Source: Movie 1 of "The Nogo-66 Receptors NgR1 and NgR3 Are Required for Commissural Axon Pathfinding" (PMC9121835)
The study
The authors test whether Nogo and its receptors NgR1 and NgR3 play a part in the navigation of dI1 commissural axons at the floorplate, the ventral midline of the embryonic chicken spinal cord.

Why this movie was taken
It tests interference with Nogo/NgR1 binding by live imaging. Embryos were electroporated on one side at E3 with Math1::tdTomato-F, which labels dI1 neurons and their axons (shown dark on a light background). Intact spinal cords were dissected at HH22 and cultured ventral side down. Three panels, top to bottom: NEP1-40 (Nogo-66 antagonist peptide, 2 µM); NEP1-40 scr. (scrambled control peptide, 2 µM); vehicle (medium only). Rostral (r) is up, caudal (c) down. Dashed lines at the bottom mark the floorplate borders; coloured arrowheads, added by the authors, mark the exit site at the right. Spinning disk z-stacks of 30-45 planes, 1.5 µm apart, every 15 min; printed clock 0.25 to 24.00 h. Scale bar 50 µm.

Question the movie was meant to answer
Does blocking Nogo/NgR1 interaction change how dI1 axons behave at the floorplate and its exit site, compared with the two controls?

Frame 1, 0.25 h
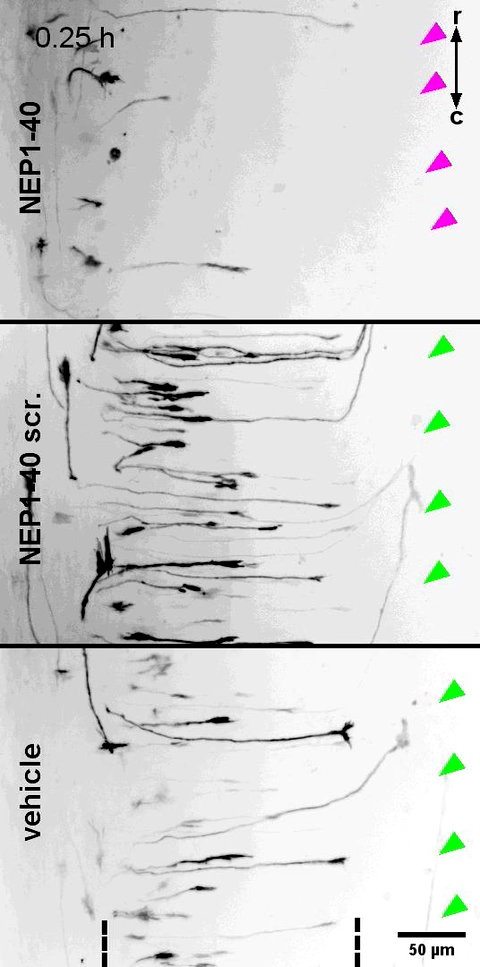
DI1 commissural neurons sit dorsally in the spinal cord and send their axons ventrally to the floorplate, the midline intermediate target. Math1-driven, membrane-targeted tdTomato marks them on one side only, so labelled axons enter at one floorplate border and cross to the other. From other work, adhesion through contactin2 and NrCAM helps growth cones enter, Slit/Robo repulsion helps them leave, and Shh and Wnt gradients then steer them rostrally along the contralateral border. The experiment asks whether Nogo binding to NgR1 is also needed: NEP1-40 should occupy the receptor and block that contact, while the scrambled peptide and vehicle should leave it intact.

At 0.25 h, crossing is already under way and not synchronised. In the scrambled control, many growth cones, seen as dense, often elongated swellings at axon tips, lie within the floorplate, and a few axons have already bent rostrally at the exit side. In vehicle, some growth cones are midway, one spreads near the exit border, and a fainter axon has passed it on a rostral slant. The NEP1-40 cord has only a few labelled axons, most still near entry, though one nears the exit. This early sparseness probably reflects electroporation or stage rather than peptide action, so later comparisons should follow individual axons, not counts.

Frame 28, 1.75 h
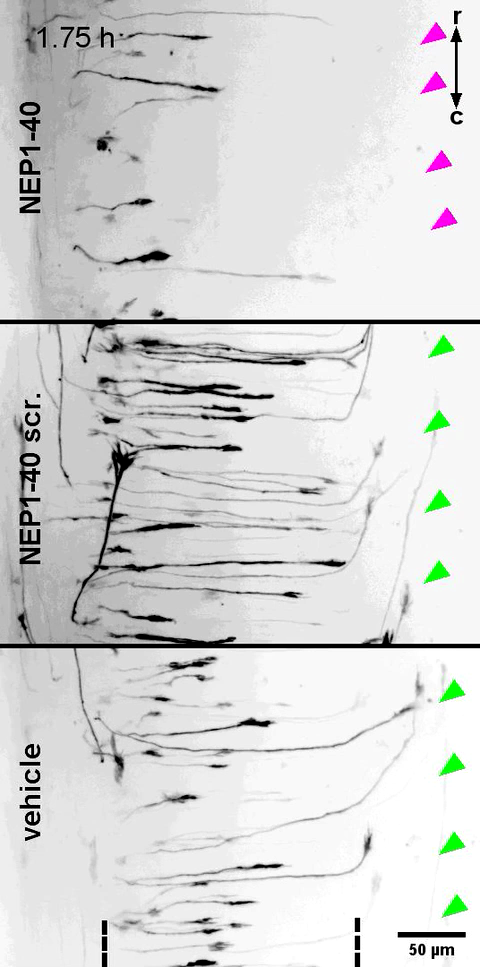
Growth cones keep crossing the floorplate, and those that reach the contralateral border in both controls switch from straight growth to rostral turning. In vehicle, the spread growth cone near the exit holds its place for about half an hour, then continues on a rostral slant; a second one reaches the border and bends rostrally. Scrambled-peptide axons also turn there. The pause fits a growth cone reading exit and rostrocaudal cues, probably with changing adhesion, though molecules are not visible here.

NEP1-40 axons enter and advance too: one tip gains roughly 75 µm in 1.5 h and another about 65 µm, nearing the exit, similar to a prominent scrambled-control axon. Blocking Nogo/NgR1 therefore does not visibly stop entry or midline elongation so far. The faint axon that was near the exit at the start slips roughly 20-25 µm beyond the border within about 45 min without turning, after which its tip is too dim to follow.

In the scrambled control, one thick axon grows rostrally along the entry border instead of crossing. An ipsilateral dI1 population takes this route in the same preparation [PMC8248161], so this need not be a guidance error.

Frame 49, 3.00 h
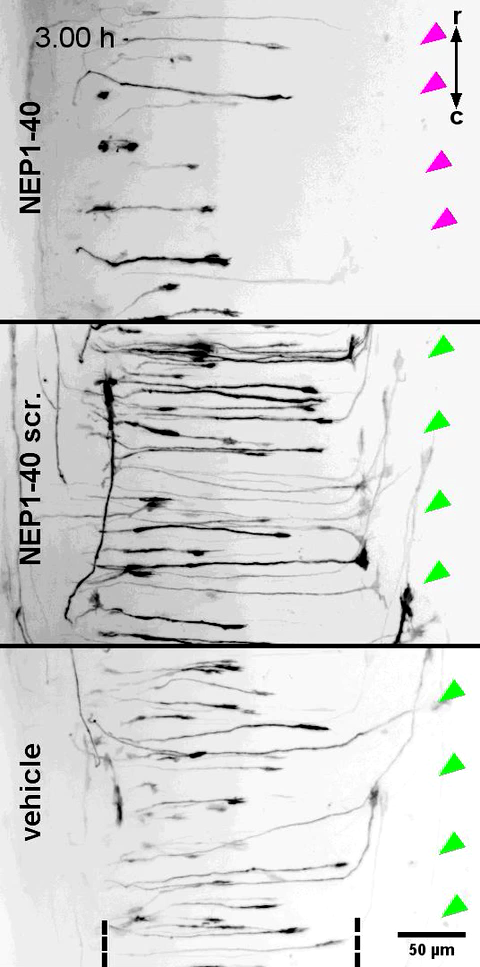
Floorplate elongation continues at similar rates in all three cords, and growth cones in both treated cords now face the decision at the exit. Followed tips advance roughly 45-60 µm in 1.25 h, including the thick NEP1-40 axons, so blocking Nogo/NgR1 still does not visibly slow mid-crossing growth.

In the scrambled control, one growth cone broadens into a large triangle at the contralateral border by 2.25-2.5 h and stays there without turning; a fainter, more caudal one splays and extends processes both rostrally and caudally by 3 h. The spread probably lets each growth cone sample opposing rostrocaudal cues before stabilising one side's cytoskeleton. In vehicle, an axon that has already turned continues rostrally.

The caudal NEP1-40 axon makes the same choice: it reaches the exit border around 2-2.25 h, fans out, and by 3 h extends roughly 30 µm rostrally. Turning is therefore possible with the peptide present.

The longitudinal scrambled-control axon keeps climbing along the entry border. The short side process it seems to carry at 2.5 h is another growth cone passing behind it on its way into the floorplate.

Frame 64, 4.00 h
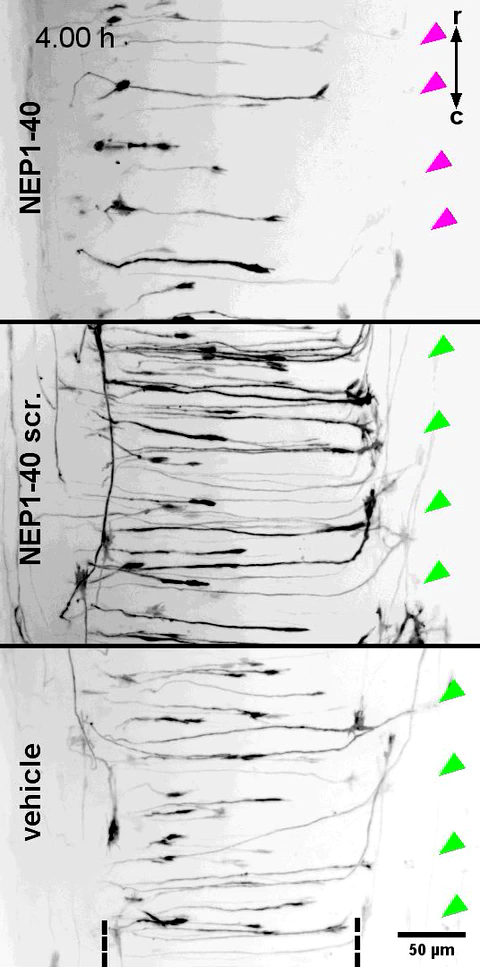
Growth cones arriving at the contralateral border now stop elongating straight ahead, broaden and choose a direction. In the scrambled control, a group of thick axons reaches the border by about 3.5 h, and their growth cones splay into several processes by 4 h. The triangular growth cone that was waiting there has resolved its pause: it elongates, then advances roughly 35-40 µm rostrally. In vehicle, a thick axon reaches the border and extends rostrally, and an already turned one moves on. Broadening probably reflects actin-rich sampling of exit cues before microtubules stabilise the rostral side.

NEP1-40 axons can also make this turn. The faint caudal axon now clearly slants rostrally, the one that had slipped past the border bends rostrally about 35 µm beyond it by 3.75 h, and another axon enters from caudally, climbing along the exit side. Midline advance is variable (about 20-55 µm in 1 h) but overlaps the controls. One thick NEP1-40 axon tilts its growth cone rostrally apparently some 20 µm before the marked border, and a thinner one forks there. This may be premature turning or transient sampling; in untreated cords most growth cones split briefly while crossing [PMC8248161].

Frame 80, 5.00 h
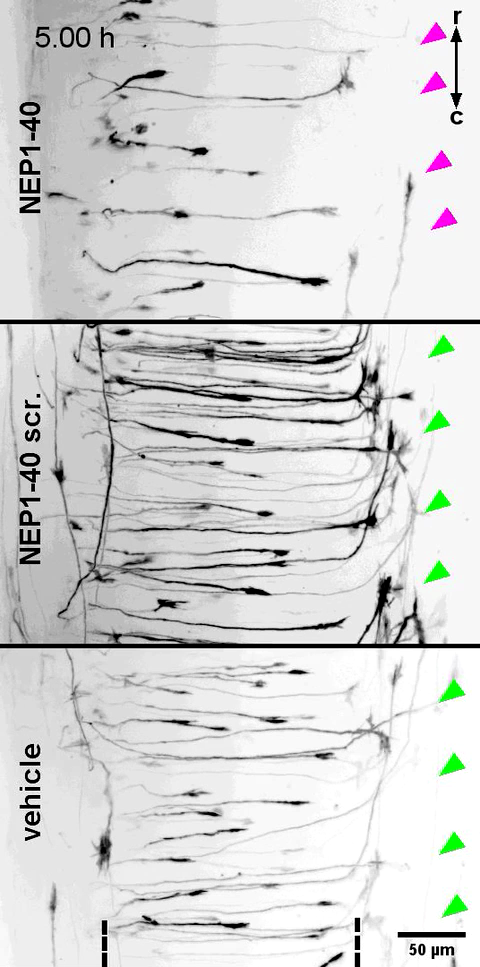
Growth cones at the contralateral border now go through splaying, then committing to one rostral process, and time there varies between neighbours. In the scrambled control, one growth cone broadens as it climbs the border, then becomes slim and points rostrally after about 45 µm. Another reaches the border and stays there, broad, while one process in the rostral group grows straight past the border. In vehicle, the growth cone I described as extending rostrally has instead splayed into a multi-pronged star, so it is still sampling.

The NEP1-40 growth cone suspected of early turning continues toward the border and splays there, which favours transient sampling over premature turning. Two other NEP1-40 tips gain roughly 40 µm, within the variable control range. The NEP1-40 axon climbing the exit side advances about 60 µm, close to a turned vehicle axon (about 55 µm). Blocking Nogo/NgR1 therefore does not visibly slow post-turn growth so far, though few axons are informative.

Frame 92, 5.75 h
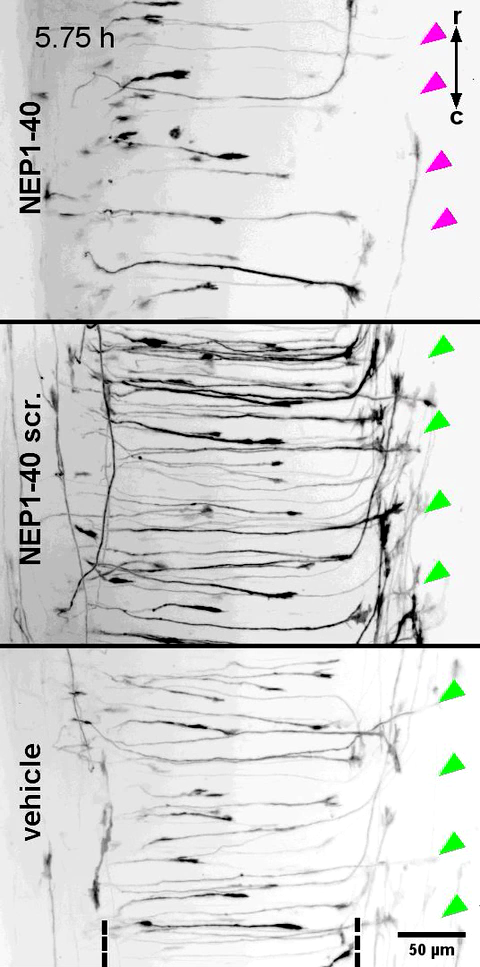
Growth cones that were sampling the contralateral border now commit, and one NEP1-40 axon completes this sequence. Its splayed growth cone narrows within about 15 min, keeps its rostral process and gains at least 50 µm, leaving a smooth bend behind. This confirms that its early tilt was sampling. Blocking Nogo/NgR1 therefore does not abolish exit or rostral turning. The thick NEP1-40 axon meanwhile reaches the border and splays, while its neighbour slows to a short creep there.

In the scrambled control, the thick rostral group likewise resolves into a compact rostral process, and a caudal growth cone climbs about 50 µm. The broad waiting one instead pushes obliquely past the border. In vehicle, the star-shaped growth cone extends roughly 20 µm caudally, and another growth cone advances caudally along the entry border. Controls thus make unusual choices too, so isolated misrouting under NEP1-40 would not be enough to show an effect. Commitment probably reflects microtubules invading the favoured process while the others collapse.

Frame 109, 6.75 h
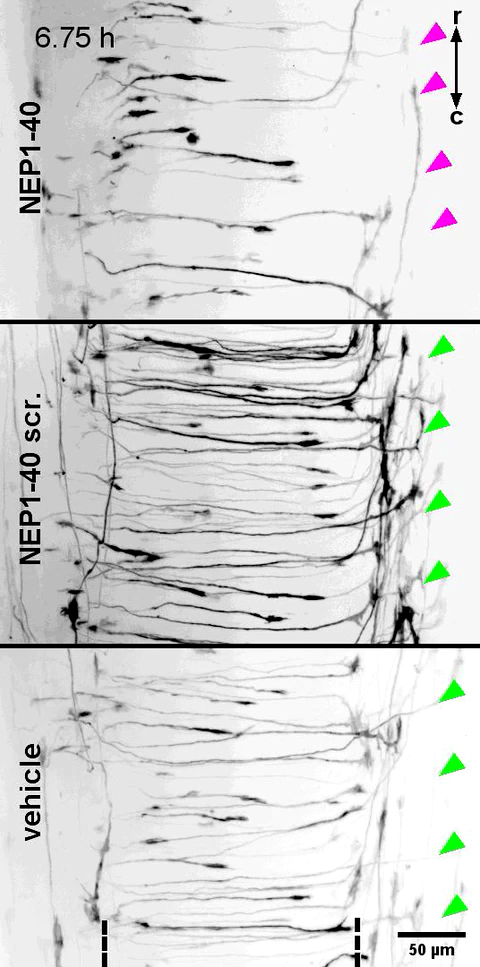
Exit choices are now starting to diverge within the NEP1-40 cord. The thick NEP1-40 growth cone that splayed at the contralateral border has not turned rostrally: it shifts about 25-30 µm outward and caudally and is still branched. Its neighbour also creeps beyond the border, spreading without a clear turn. This could be a weakened response to exit cues, or prolonged sampling. In contrast, a faint follower spreads at 6.25 h and bends rostrally alongside the axon that turned earlier by 6.75 h, another growth cone runs about 35 µm past the border before elongating rostrally, and the axon climbing the exit side gains about 45 µm. Rostral choice and rostral growth therefore still work in some axons.

In the scrambled control, one growth cone broadens at the border, then bends rostrally within about 30 min, while another arrives and splays. The axon that pushed past the border barely advances, so controls hesitate there too. A climbing growth cone meets an axon at the border; their overlap hides whether that axon turned caudally. In vehicle, the star-shaped growth cone partly withdraws its caudal process and appears to favour its rostral side, so a caudal probe can be reversed.

Followed midline tips mostly gain 20-40 µm in all cords.

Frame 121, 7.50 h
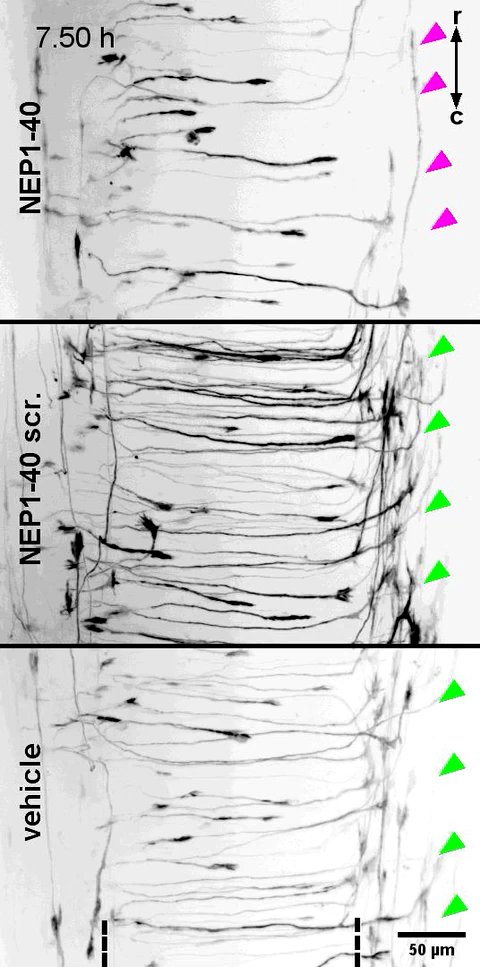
Exit behaviour remains mixed under NEP1-40 rather than blocked. The thick axon that had shifted caudally creeps another 15 µm outward past the contralateral border in 45 min; its tip is still broad and only begins to tilt rostrally, so this looks like prolonged or weakened reading of the exit cues. The rostral process of roughly 40 µm that appears beside its neighbour traces back to an axon climbing from caudally, whereas the neighbour itself stays splayed. The outer NEP1-40 axon gains about 40 µm rostrally, and midline tips gain 25-30 µm, close to the controls.

In the scrambled control, the dense border swelling moves rostrally past the bend and leaves thin axons behind, so it was climbing growth cones rather than a caudal turn. Another growth cone reaches the border and splays. Near the entry side, a thinner axon's growth cone overlaps a thick one, so that the pair looks forked; it veers about 20 µm rostrally inside the floorplate while the thick one keeps its course, so premature turns also occur in controls. In vehicle, the growth cone that was star-shaped has completed a caudal hook and heads rostrally.

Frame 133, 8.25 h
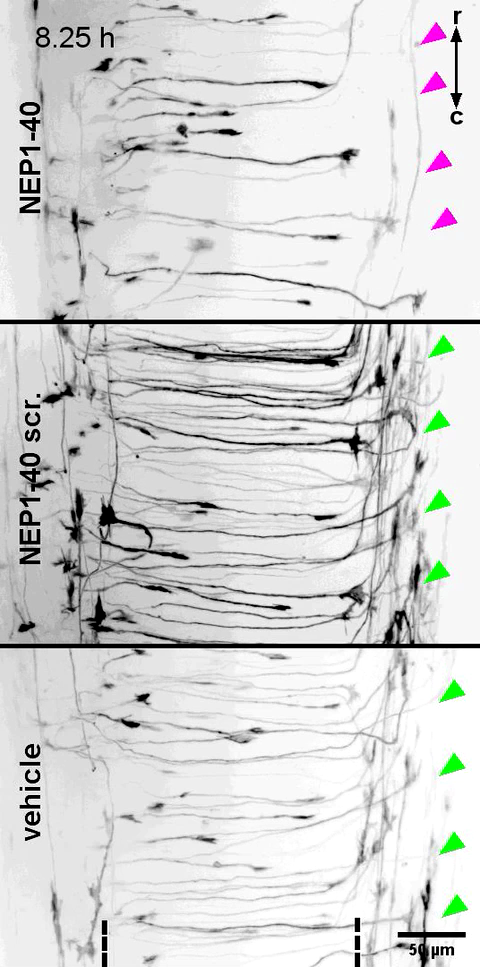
Growth cones are making unusual choices inside the floorplate as well as at its exit, and the clearest is in a control. In the scrambled control, the growth cone that veered rostrally near the entry side bends back on itself and is now at the entry border, after reaching only some 35-40 µm into the floorplate; its thick companion moves slightly forward as a separate axon. Re-entering a side normally left behind suggests a local failure to stay on the crossing path.

Under NEP1-40, a faint growth cone also climbs obliquely rostrally within the floorplate, roughly 20 µm past the thick axon. Another reaches the contralateral border, splays and has not yet turned. The delayed thick axon creeps about 12 µm outward, still broad, and its neighbour has now been splayed beyond the border for over 2 h. Untreated dI1 axons need 1.4 ± 1.0 h to turn [PMC8248161], so this is long but not yet exceptional. Midline tips gain 20-40 µm, overlapping the controls.

At the scrambled exit, a thick growth cone extends processes both rostrally and caudally, probably sampling. Beside it, one growth cone reaches outward onto the shaft of an axon that has already turned rostrally; together they look like a caudal arch. In vehicle, one axon completes a smooth rostral bend, and a growth cone that has sampled the border since about 5.75 h starts rostrally.

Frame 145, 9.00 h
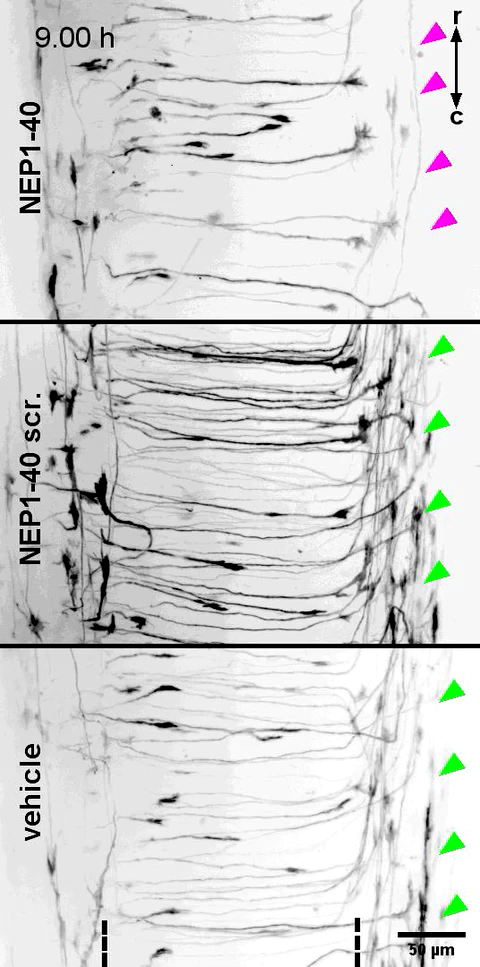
Several growth cones reach the contralateral border together and sample it, and the outcomes differ. In the scrambled control, the growth cone probing in both directions loses its caudal process and compacts rostrally within about 30-45 min, while a more caudal one narrows from a splay into a clear rostral bend, probably as one process is stabilised.

Under NEP1-40, two further axons arrive and splay, and the one already waiting shifts its multi-pronged growth cone about 15 µm rostrally without yet becoming slim. The delayed thick axon now arches caudally beyond the border, so its slight rostral tilt did not last. This is the strongest candidate exit error so far, but it is one axon, and its tip is leaving view. Its neighbour is still splayed after about 3 h, longer than most untreated turns. Midline tips still gain about 25-40 µm, overlapping the controls.

The scrambled-control axon that looped back climbs about 20 µm rostrally along the entry border, so its return across that border is sustained. It never reached the midline, and it may have rejoined the route that ipsilateral dI1 axons use.

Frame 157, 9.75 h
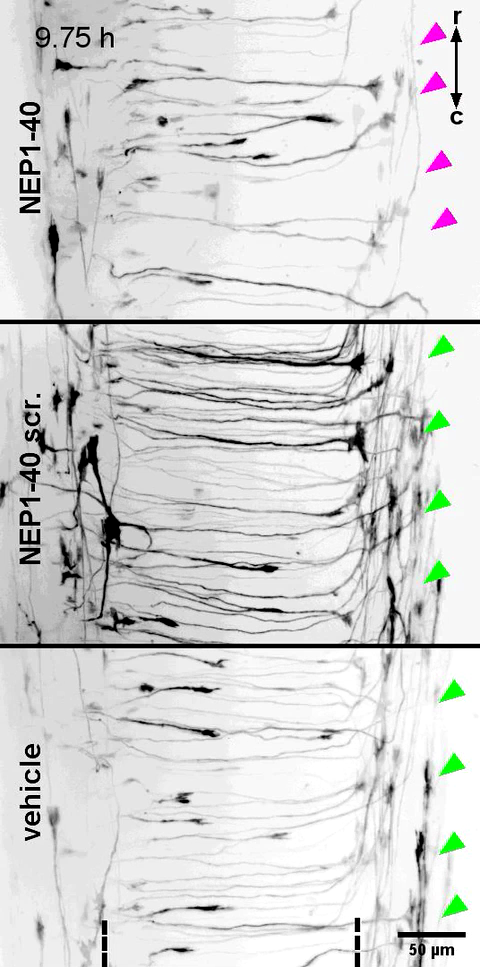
Longitudinal growth along the entry side, rather than crossing, is now most obvious in the scrambled control. The looped-back growth cone advances roughly 30 µm rostrally, drifting away from the floorplate, and a second growth cone climbs alongside until the two lie together. A third climbs about 25 µm to the looped axon's bend. Contact between axons may help hold these growth cones on this path, though they could partly be ipsilateral dI1 axons. Because this occurs with scrambled peptide, it cannot be attributed to Nogo/NgR1 blockade.

At the NEP1-40 exit, one waiting growth cone narrows and gains about 25 µm outward and rostrally, so it is probably committing. A more rostral thick axon instead creeps about 15 µm past the border, still splayed. Control growth cones also splay there: a scrambled one extends both rostrally and caudally, so prolonged sampling alone does not distinguish the treatments. Followed midline tips gain about 30 µm under NEP1-40 and 25-40 µm in controls.

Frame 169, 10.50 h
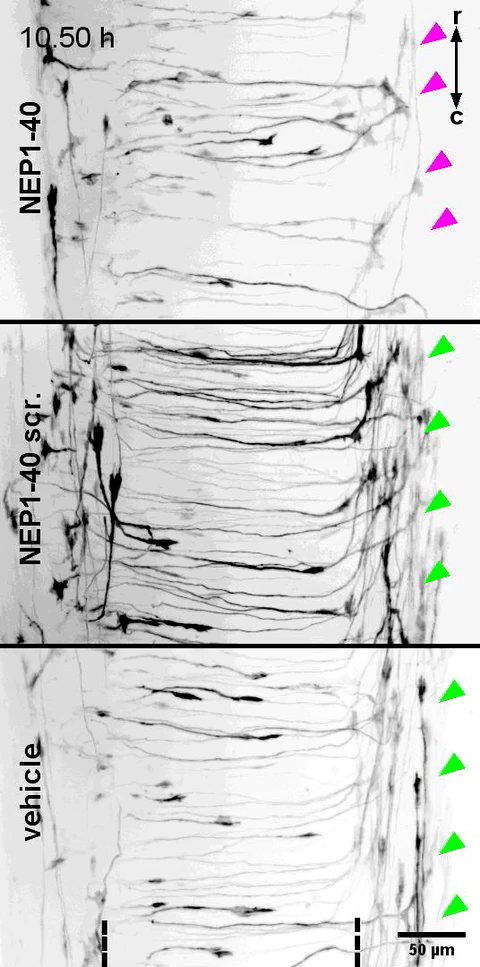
Growth cones at the contralateral border commit rostrally in the scrambled control, while the NEP1-40 exit shows both a late turn and a new candidate error. The scrambled growth cone extended both ways loses its caudal process and climbs roughly 30 µm, leaving a sharp bend; the more rostral thick group also compacts rostrally.

Under NEP1-40, two growth cones that had run together part at the border: one keeps going outward, the other heads outward and caudally, about 20 µm in half an hour. The thick axon splayed past the border reaches caudally until it touches the obliquely growing axon, so its apparent caudal bend may be contact only. The long-splayed caudal neighbour apparently now sends its growth cone obliquely rostrally, roughly 25 µm in 45 min, after more than 3 h at the exit.

At the scrambled entry border, the dense knot resolves into at least two growth cones. One splays into the floorplate, slims within about 30 min and advances roughly 40 µm contralaterally; another climbs about 30 µm. Neighbours thus choose opposite routes from one site, so contact there does not force longitudinal growth.

Midline tips gain about 20-40 µm in all cords, and turned vehicle axons about 45-60 µm.

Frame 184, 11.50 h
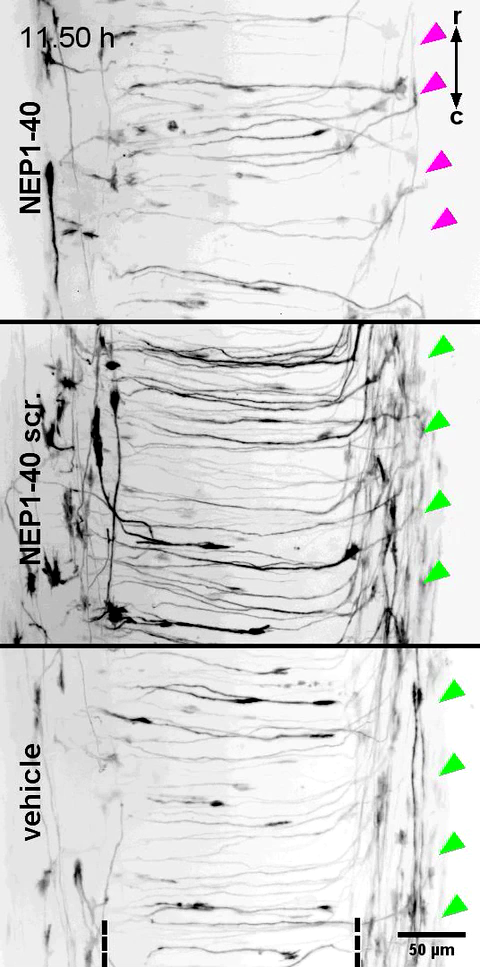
A caudal turn under NEP1-40 is now clear, while a neighbouring suspicion dissolves. The growth cone that parted from its companion at the border lies about 35 µm beyond it and some 20 µm caudally by 11.5 h, leaving an oblique shaft and no rostral process. Its companion drifts outward and rostrally, so two axons that arrived together choose opposite ways, as if the rostral signal were read only weakly. The thick axon now ends separately in a broad growth cone at the exit, with the oblique axon bending rostrally beside it, so contact created its apparent caudal bend. Farther caudally, a growth cone that had probed caudally commits obliquely rostrally by 11-11.5 h. The delayed caudal axon still arches outward. A midline tip gains about 35 µm, against 40-50 µm in controls.

In the scrambled control, the prominent axon's growth cone forks rostrally and caudally just before the border at 11.25 h and is broad at the border by 11.5 h, undecided. At the entry border, one climbing growth cone nearly stalls while its companion gains roughly 60 µm, so contact does not keep them together. In vehicle, a faint axon becomes a row of beads, probably degenerating.

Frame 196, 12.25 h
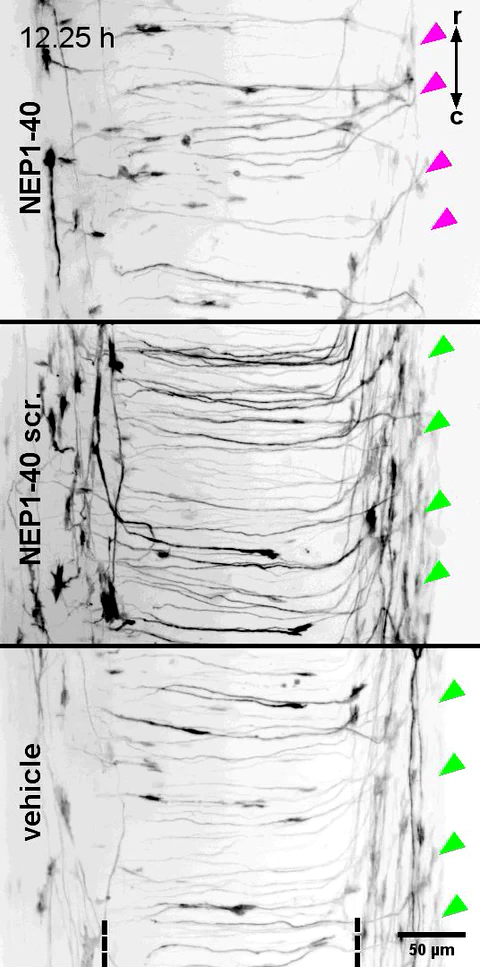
Growth cones in both controls finish sampling the contralateral border and commit rostrally. In vehicle, two neighbouring growth cones arrive by about 11.75 h. One extends rostral and caudal processes, the caudal one reaching its neighbour by 12 h; by 12.25 h they are separate, compact and both tilted rostrally. Contact did not trap them, and the losing process probably collapsed while the other was stabilised. The prominent scrambled-control growth cone stays multi-pronged until 12 h, then slims and climbs about 20 µm by 12.25 h, so its choice takes nearer an hour than minutes.

Under NEP1-40, the caudally turned axon reaches the outer part of the exit side, where it meets axons growing rostrally; its shaft persists, but its tip can no longer be told apart. Another growth cone stops just inside the border by about 11.75 h, over that same shaft, and remains broad, too briefly to call a stall. The rostral thick axon tilts its tip slightly rostrally without clear commitment, and the delayed caudal axon still arches outward.

Scrambled-control midline tips gain about 30-40 µm. The beaded vehicle axon is reduced to a few fragments, supporting degeneration.

